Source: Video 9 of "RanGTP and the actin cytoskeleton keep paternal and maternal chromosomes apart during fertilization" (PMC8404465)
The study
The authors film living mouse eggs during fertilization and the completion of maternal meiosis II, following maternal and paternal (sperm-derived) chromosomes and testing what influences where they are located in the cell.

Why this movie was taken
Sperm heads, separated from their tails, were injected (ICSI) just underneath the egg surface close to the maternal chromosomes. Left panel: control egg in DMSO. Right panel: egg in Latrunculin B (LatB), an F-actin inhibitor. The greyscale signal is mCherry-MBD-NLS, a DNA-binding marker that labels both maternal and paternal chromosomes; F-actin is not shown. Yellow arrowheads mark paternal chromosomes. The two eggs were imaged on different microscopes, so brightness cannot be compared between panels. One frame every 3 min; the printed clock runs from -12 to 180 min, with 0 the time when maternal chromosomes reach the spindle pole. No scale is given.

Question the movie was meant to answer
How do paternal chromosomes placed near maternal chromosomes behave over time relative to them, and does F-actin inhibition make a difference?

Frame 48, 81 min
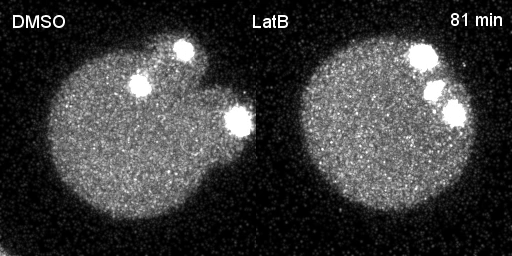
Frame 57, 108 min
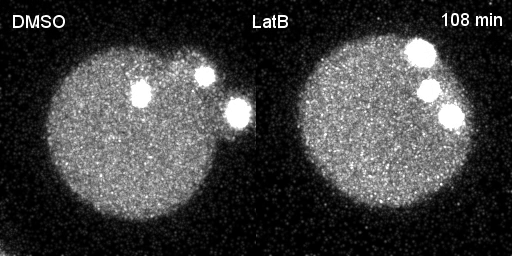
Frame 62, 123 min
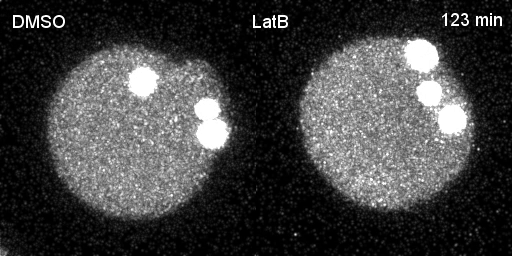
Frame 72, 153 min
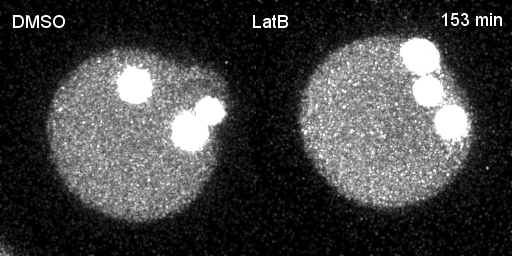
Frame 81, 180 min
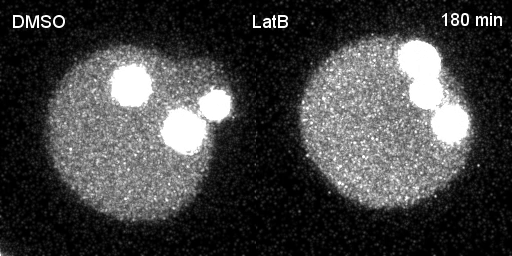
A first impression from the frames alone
Cone collapse, polar body sliding, inward paternal movement and onset of chromatin growth occur almost together. Seen: paternal chromatin is nearly stationary in the cone from about 84 to 111 min, then moves inward almost continuously until about 132 min. In the same window the polar body chromosomes make their fastest shift toward it (about 111-117 min), the retained maternal set drifts the opposite way toward its nearest cortex, and retained and paternal masses begin to enlarge. The three masses move in different directions, so simple in-plane egg rolling does not explain this. The onset is also earlier than the notes' 123-135 min burst. Inference: a cell-wide switch may be at work. For example, nuclear envelope sealing could confine the Ran-GTP source, switching off the chromatin signal to the actomyosin cap so the cone collapses. A shared fall in Cdk1 or a global relaxation of the cortex would look the same. LatB chromatin starts enlarging at a similar time (from about 100 min), so growth itself would not depend on the cone.

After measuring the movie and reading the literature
Sperm cone collapses as the pronuclei start growing
In a fertilized mouse egg, the surface bump holding the father's chromosomes flattens and carries them inward at about the time the parental chromosome sets begin to swell, a known step of pronucleus formation; in one companion egg, two such bumps collapsed 27 min apart, so a single simultaneous switch does not fit that egg.

What cannot be tested comes first: no movie carries a nuclear-envelope, import, Ran-GTP or Cdk1 reporter, all are projections, and eggs are few. Cause is therefore open.

The fertilization cone is an actin-rich bulge over sperm chromatin. In the single control egg of Video 9, the paternal mass sits in it at 1.15 egg radii until 111 min, then travels to 0.54 radii by 138 min as the bulge disappears. Chromatin growth accelerates in the same interval: retained maternal set at about 105 min, polar-body chromosomes at 110-113, paternal at 113-116; polar-body chromosomes shift fastest at 108-117 min. The observation stands, with corrections: the polar body had crept since about 45 min, the retained set had grown slowly since about 57 min, and its opposite drift is mainly one small step.

Paternal growth and inward movement begin together in 3 of 3 eggs measured: this one, Video 6 'move away' (frames 67.5 and 68) and Video 2 (both frame 48.5), though Video 2 shows no clear cone. Retained growth joins in 2 of 2 measured. Polar-body growth does not: it lags by 15-19 min in Video 6. LatB chromatin swells from 95-100 min without a cone.

A simultaneous egg-wide switch fits Video 9 but not Video 7, the one egg with F-actin. There the retained maternal set also lies in an actin-rich bulge, whose strong F-actin falls below half its plateau at 117 min, against 144 min for the paternal cone in the same cytoplasm (1 of 1 egg). Local timing under a permissive meiotic exit is my inference; a slow global decline read at different local thresholds is not excluded. Growth onset in that egg is obscured by bright actin (maternal 110-121, paternal 118-131 min), so growth and collapse cannot be ordered. If the paternal lag is real it would weaken the envelope-sealing idea.

Polar-body sliding may be repacking as the cone vacates space; in Video 7 the polar body swings back during paternal cone collapse, but its early creep in Video 9 and possible egg rotation speak against a sole cause.

The source figures stop before this event or ignore it: Fig. 7D at 60 min, Fig. 7A at 90 min, Fig. 6A with the paternal mass still at the edge. The central event is published: Scheffler et al. show the male pronucleus moved inward by the flattening cone, and an earlier paper states that cones regress by pronuclear formation. The finding is real and ordinary; the only leftover lead is two cones collapsing 27 min apart, seen in one egg.

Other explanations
1. Global Cdk1/MAPK fall directly relaxing the cortex: fits near-synchronous growth in V9; simultaneous collapse is contradicted by V7, but a slow global fall read at two different local thresholds (cone size, chromatin amount) is not excluded. About 35%. 2. Envelope sealing confines Ran-GTP: retained growth (105) precedes cone collapse (114) in V9, but paternal growth (113-116) does not precede it; in V7 onset estimates are too method-dependent to order (maternal 110-121, collapse 114-120; paternal 118-131, collapse about 138-150). A paternal lag between growth and collapse in V7, if real, would count against tight coupling. About 35%, untested. 3. Egg rotation: cannot remove a bulge from the outline by itself or explain growth; may contribute to PB and retained-set shifts because only projections exist. About 10% for the whole event, 40% as contributor. 4. Mechanical repacking of the PB: in V7 PB swings back (x 160 to 126) at 135-150 min as the paternal cone collapses; but in V9 its creep starts over an hour before collapse, and in V7 whole-egg motion was not excluded. About 40%. 5. Display artefact: cytoplasm is nearly flat after 108 min (129 to 123) while areas more than double, so true swelling or import; under 10%.

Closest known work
Nearest: PMC7864974 (opened; Scheffler et al. 2021): male pronucleus forms in the cone and is moved rapidly inward by its flattening, then launched by Rab11a/Spire/Formin-2 actin; a cone-like structure forms behind female pronuclei forced to the surface by nocodazole. Same: the central event. Differs: not sperm heads beside the spindle; I found no comparison of collapse times of maternal and paternal cones in one egg in the passages read. PMC2746308 (opened): chromatin-induced cones regress by pronuclear formation (data not shown); scattered maternal chromosomes make several cones. PMC3179692 (opened): chromosome-induced cap protrusion; no collapse timing found. PMC4058113 (not opened; abstract): MAPK falls around pronuclear formation. What is left as new: only the 27-min asynchrony of two cones in one untreated egg.

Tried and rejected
Panel cropping as cause of inward motion: true edge at x=256, tracks redone. Frame splicing during the event: inter-frame differences steady. Drift: fitted egg centre moves about 2 px over 105-126 min. V7 chromatin onset by blue minus red: actin saturation hides chromatin, extrapolations vary by over 10 min, so no ordering claimed. V7 circle fit changes with the flattened outline (R 50-64 px), so F-actin areas are used only for half-times; 27 min exceeds the 3 min sampling. No accessible Ran/Cdc42/MRCK paper on male pronucleus ingression was found; earlier reports may exist outside the open literature.

